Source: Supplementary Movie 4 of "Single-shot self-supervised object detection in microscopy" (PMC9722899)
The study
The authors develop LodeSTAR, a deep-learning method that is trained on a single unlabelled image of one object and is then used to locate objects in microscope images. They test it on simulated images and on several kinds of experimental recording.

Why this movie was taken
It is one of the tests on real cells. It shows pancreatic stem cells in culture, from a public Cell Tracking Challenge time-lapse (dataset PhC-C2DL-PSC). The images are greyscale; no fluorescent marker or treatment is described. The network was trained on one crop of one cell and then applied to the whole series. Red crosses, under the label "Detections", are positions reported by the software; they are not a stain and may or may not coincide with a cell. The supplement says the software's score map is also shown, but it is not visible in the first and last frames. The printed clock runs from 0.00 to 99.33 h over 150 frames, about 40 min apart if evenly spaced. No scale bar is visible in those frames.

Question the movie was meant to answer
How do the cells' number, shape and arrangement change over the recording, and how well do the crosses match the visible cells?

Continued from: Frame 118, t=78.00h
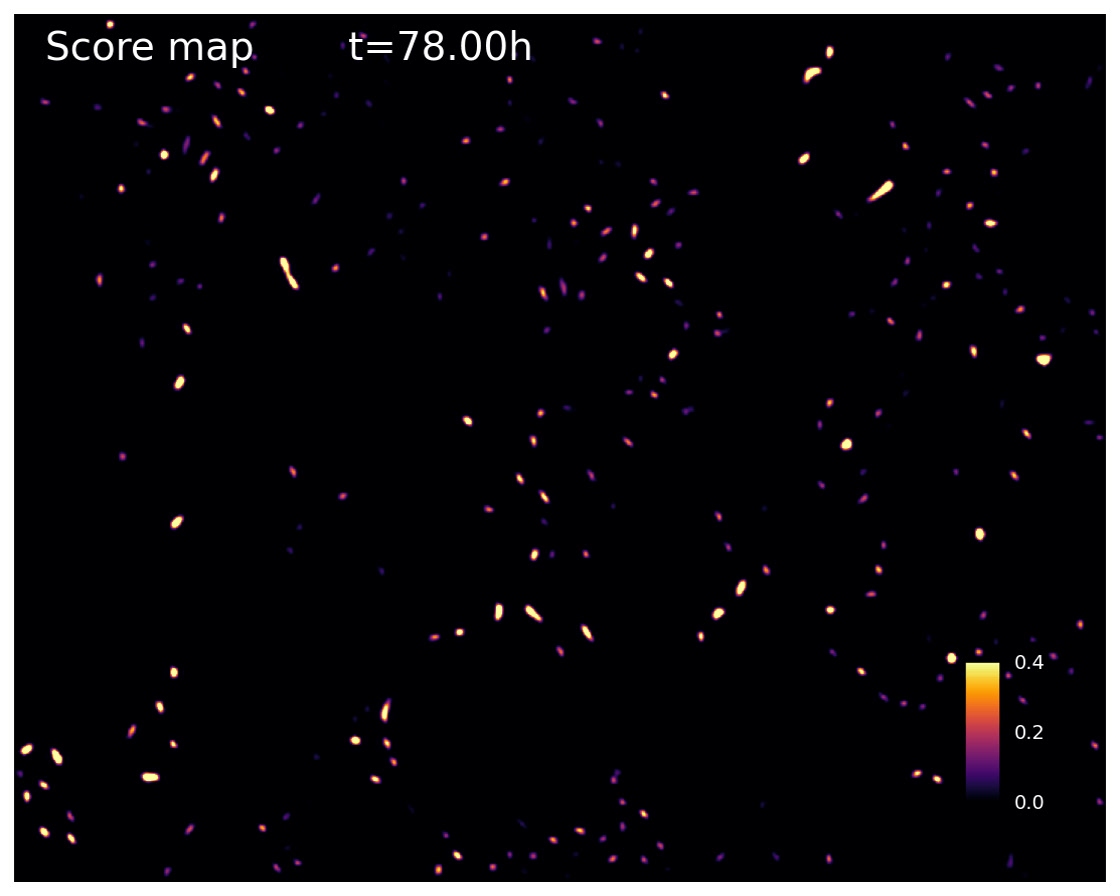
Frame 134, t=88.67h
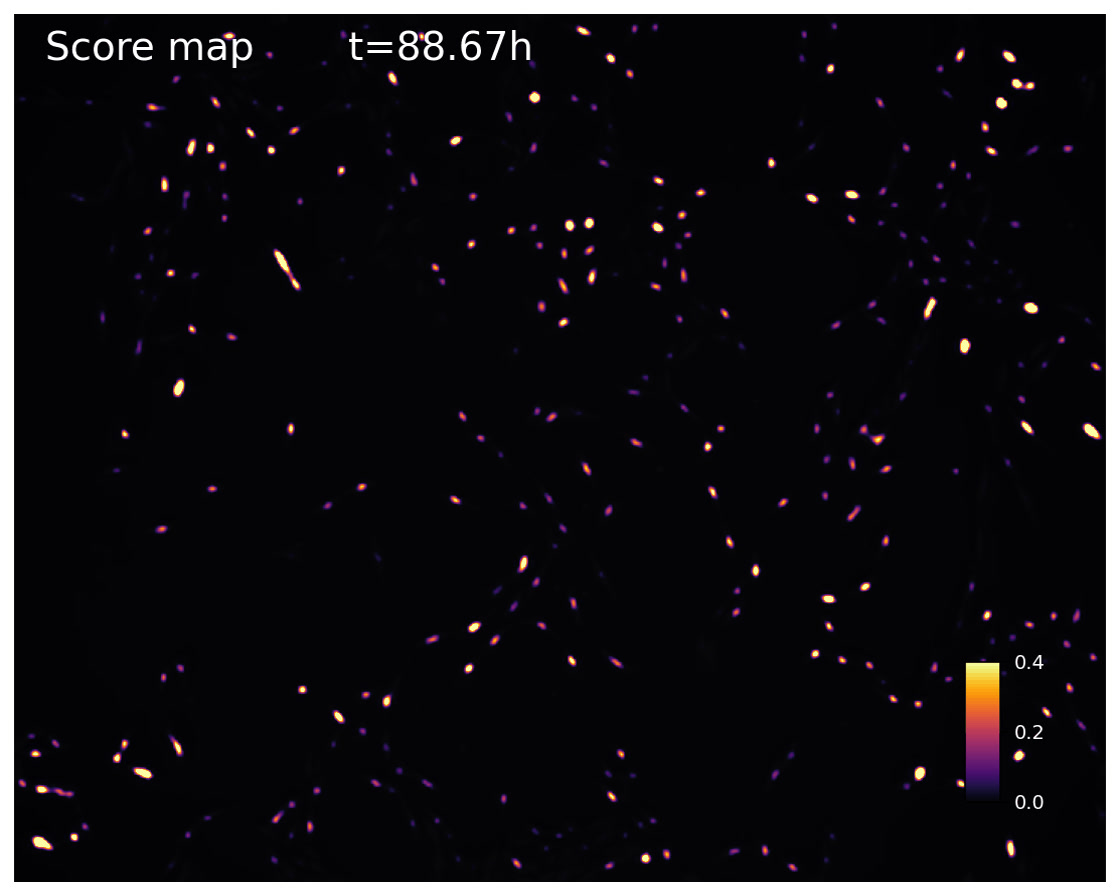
Many cells complete division and flatten again here, while sparse parts of the network fill in. The elongated body in the right-hand strand gives way to several weaker peaks by 80.00 h, supporting cleavage, and the round cell near the strand's foot also loses its single strong peak. On the right side of the upper-centre arc, a strong body elongates by 85.33 h and resolves into separate bodies by 86.67 h. On the sparse left, a bright cell becomes two by 80.67 h, the daughters nearly two cell lengths apart, and the one above it rounds at 84.67 h and is paired by 86.00 h; these isolated cells give the clearest cytokineses here. Farther right, round peaks seen at 81.33 and 85.33 h fade within about 2 hours, probably through mitotic exit and respreading. Others are newly rounded there by 88.67 h, so cycling is still unsynchronised.

Cells now form a looser string between the arc and the right-of-centre group, probably through both division and migration.

The long upper-left body stays fixed throughout, now often as one continuous band without a waist, so its two sisters are tightly apposed or have fused. The compact lower-left cell and another on the left also remain fixed and undivided.

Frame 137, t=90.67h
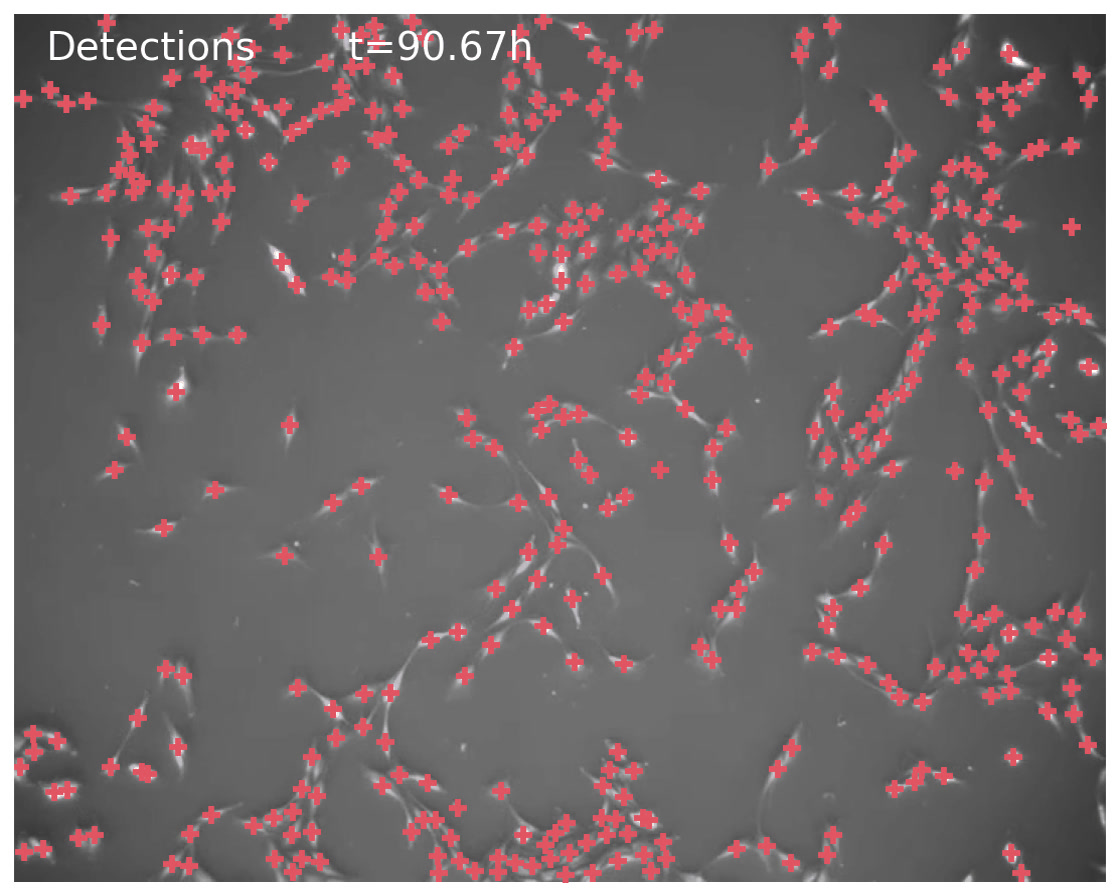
Mitosis now runs in several neighbours almost together, and the whole cycle of shape takes about two hours. Just above the central chain, three weakly scoring, elongated cells at 88.67 h are round by 89.33 h, stretched or two-lobed by 90.00 h and paired by 90.67 h. A spindle near the right edge passes through the same steps, while one at the upper margin of the lower-right cluster is round at 89.33 h, elongates and is also multiply marked. Shared ancestry could explain the near-synchrony in the trio, though chance is possible.

With phase returning, the network appears as aligned, overlapping spindles in crowded bands, especially along the lower edge, where scores were faint. This supports low scores as flattened, interphase cells. Wide bare areas remain, so contact and local division still shape the pattern.

The long upper-left body persists under two crosses. Total crosses are now about 450, still inflated by doubles; several supposedly bare sites actually carry faint round objects, probably debris or detached cells.

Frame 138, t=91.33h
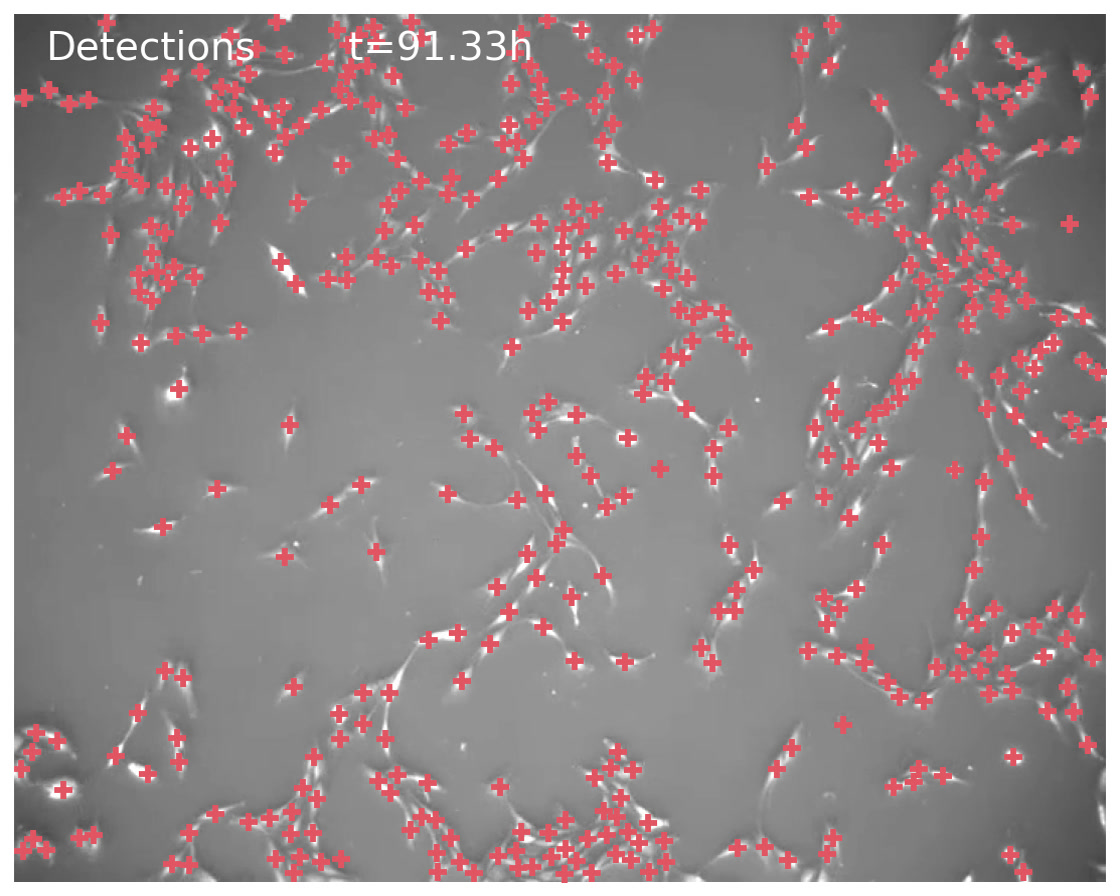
Several cells finish mitosis within these 40 minutes, while most others hold place and shape. Near the upper right corner, a bright, thick body gives way to two dimmer ones, and a round cell at the right edge does the same, as expected when cleavage is followed at once by flattening. In the upper left, a bright two-lobed body separates into two distinct cells, probably by late cytokinesis. In the upper-centre arc, another bright body dims and gains a cross, so division there is likely too.

Above the central chain, the recent daughter pairs stay near each other and remain tapered, so separation is slower than cleavage. Where the central network approaches the lower-left group, the outermost cell loses its link when its neighbour pulls in its long process and rounds, perhaps before mitosis; the outermost cell itself stays a short spindle.

In the lower left, two bright bodies each drop from two crosses to one, suggesting overcounting. A new cross marks bare substrate in the lower right, and the compact lower-left cell remains undivided.

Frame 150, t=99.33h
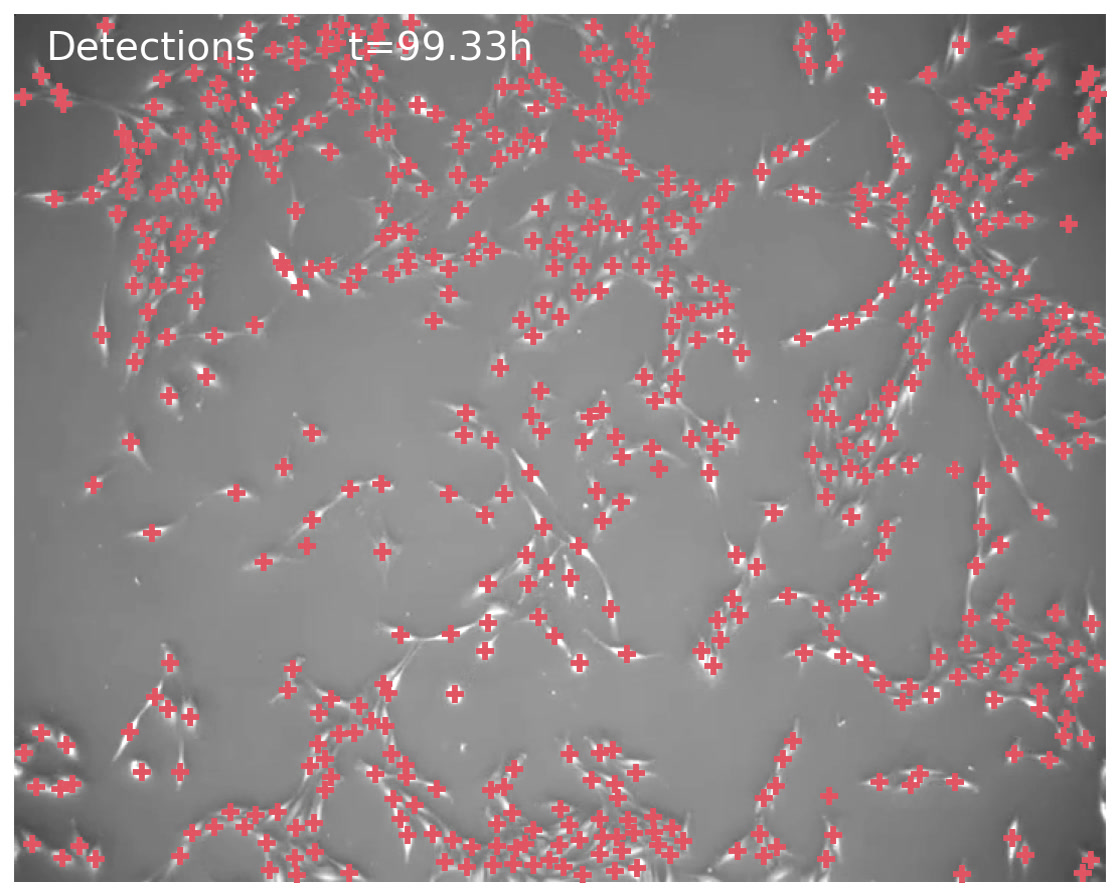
Proliferation carries on to the end, with fast divisions filling the sparse left side. The small spindle left of centre shortens by 94.00 h, turns thick and bright by 95.33 h and is two by 96.00 h; the daughters then crawl apart as slender cells. Above and left of it, a bright cell keeps a short process until 94.67 h, is round at 95.33 h, becomes two-lobed at 96.67 h and leaves two flatter bodies by 98.00 h. It is the left-hand cell called fixed and undivided at 88.67 h, so that cell was delayed rather than arrested. A round cell in the upper left also divides by 96.67 h.

Cells now string out to the long, bright upper-left body, which remains in place without dividing, so the network grows around it. A compact lower-left cell persists too.

Over 99 h the scattered cells have become branched bands of aligned, tapered spindles with open gaps, probably because sisters stay local and cells follow neighbours. Crosses rise from about 82 to about 557, or 2.8 doublings at face value; since 24.67 h they have doubled about every 31 h, close to the 30 and 33 h taken by cells followed from one division to the next. Double marks and fixed crosses on apparently bare substrate keep this approximate.

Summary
These unlabelled pancreatic stem cells use one adhesive, polarized form for crawling and a rounded form for dividing. At 0 h they were scattered spindles and teardrops; by 8 h most had reshaped their processes but barely travelled, and the first divisions had occurred. Unsynchronised mitoses then ran through the recording: a cell shortened, rounded, stretched and became two flatter, tapered daughters, often within 2-3 h (clear at 37-41 h, 72-78 h and 89-91 h). Actomyosin rounding, cytokinesis and renewed adhesion probably drive this cycle, though no molecule was imaged. Cells followed from one division to the next took about 30 and 33 h.

Daughters usually stayed nearby, so chains lengthened and groups filled by 38 h. Some sisters crawled farther apart, and by 71 h migration and long processes were joining groups into a branched network. Links broke and re-formed; one lasted through a mitosis, after which a daughter moved along it to the neighbour. A few bodies stayed fixed and undivided. At 99.33 h, crowded bands of aligned spindles surrounded areas still bare, so proliferation had clearly outpaced visible loss without reaching confluence.

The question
The movie answers it partly. The 0.00, 24.67 and 99.33 h frames clearly show cells increasing, most remaining or returning to tapered spindles, and scattered cells becoming branched, crowded bands. Crosses rise from about 82 to 107, then about 557, implying roughly two and a half to three doublings; after little change in the first 8 h, they double about every 31 h from 24.67 h onward, consistent with the single-cell cycle times. Entry across the field edges could contribute. Crosses match isolated cells well. Errors run both ways: double marks on long or bright bodies and fixed crosses on apparently bare substrate overcount, while touching cells marked once and unmarked cells at the edge undercount. In the 99.33 h bands, overlap prevents checking each cross. Without manual counts, accuracy cannot be given. The 55.33 and 76.67 h score maps show response, not complete shape, and the score scale hides a few lower-right cells.

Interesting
1. Rounded cells score strongly and flattened ones weakly, as at 76.67 h, so score might report mitotic rounding without a label. Confidence is moderate: fixed compact bodies also score strongly, and the training crop sets the preference. Compare scores with a histone reporter and phospho-histone H3 staining.

2. The long upper-left body at 99.33 h traces back to one cell that contracted and became two at 23.33 h. The two stay end to end, still separate peaks near 50 h but often one continuous band after 78 h, with no further visible division in 76 h, over twice the cycle time seen elsewhere. A compact lower-left body, tapered at 0 h, contracts at 18.67 h and persists undivided to the end, shifting slightly late on. Arrest, senescence, late fusion of the sisters or death could explain them; another apparently stalled left-hand cell did divide at 96.67 h. I am fairly sure they persist, not why. Nuclear and membrane labels, a viability dye and senescence staining would help.

3. Cells form aligned bands despite free substrate, even a ring in the lower left corner at 76.67 h. Adhesion or contact-following may guide them, but sisters staying local could suffice. Confidence is low to moderate. Track labelled lineages, block cadherins, and compare spacing with simulations of division plus random migration.

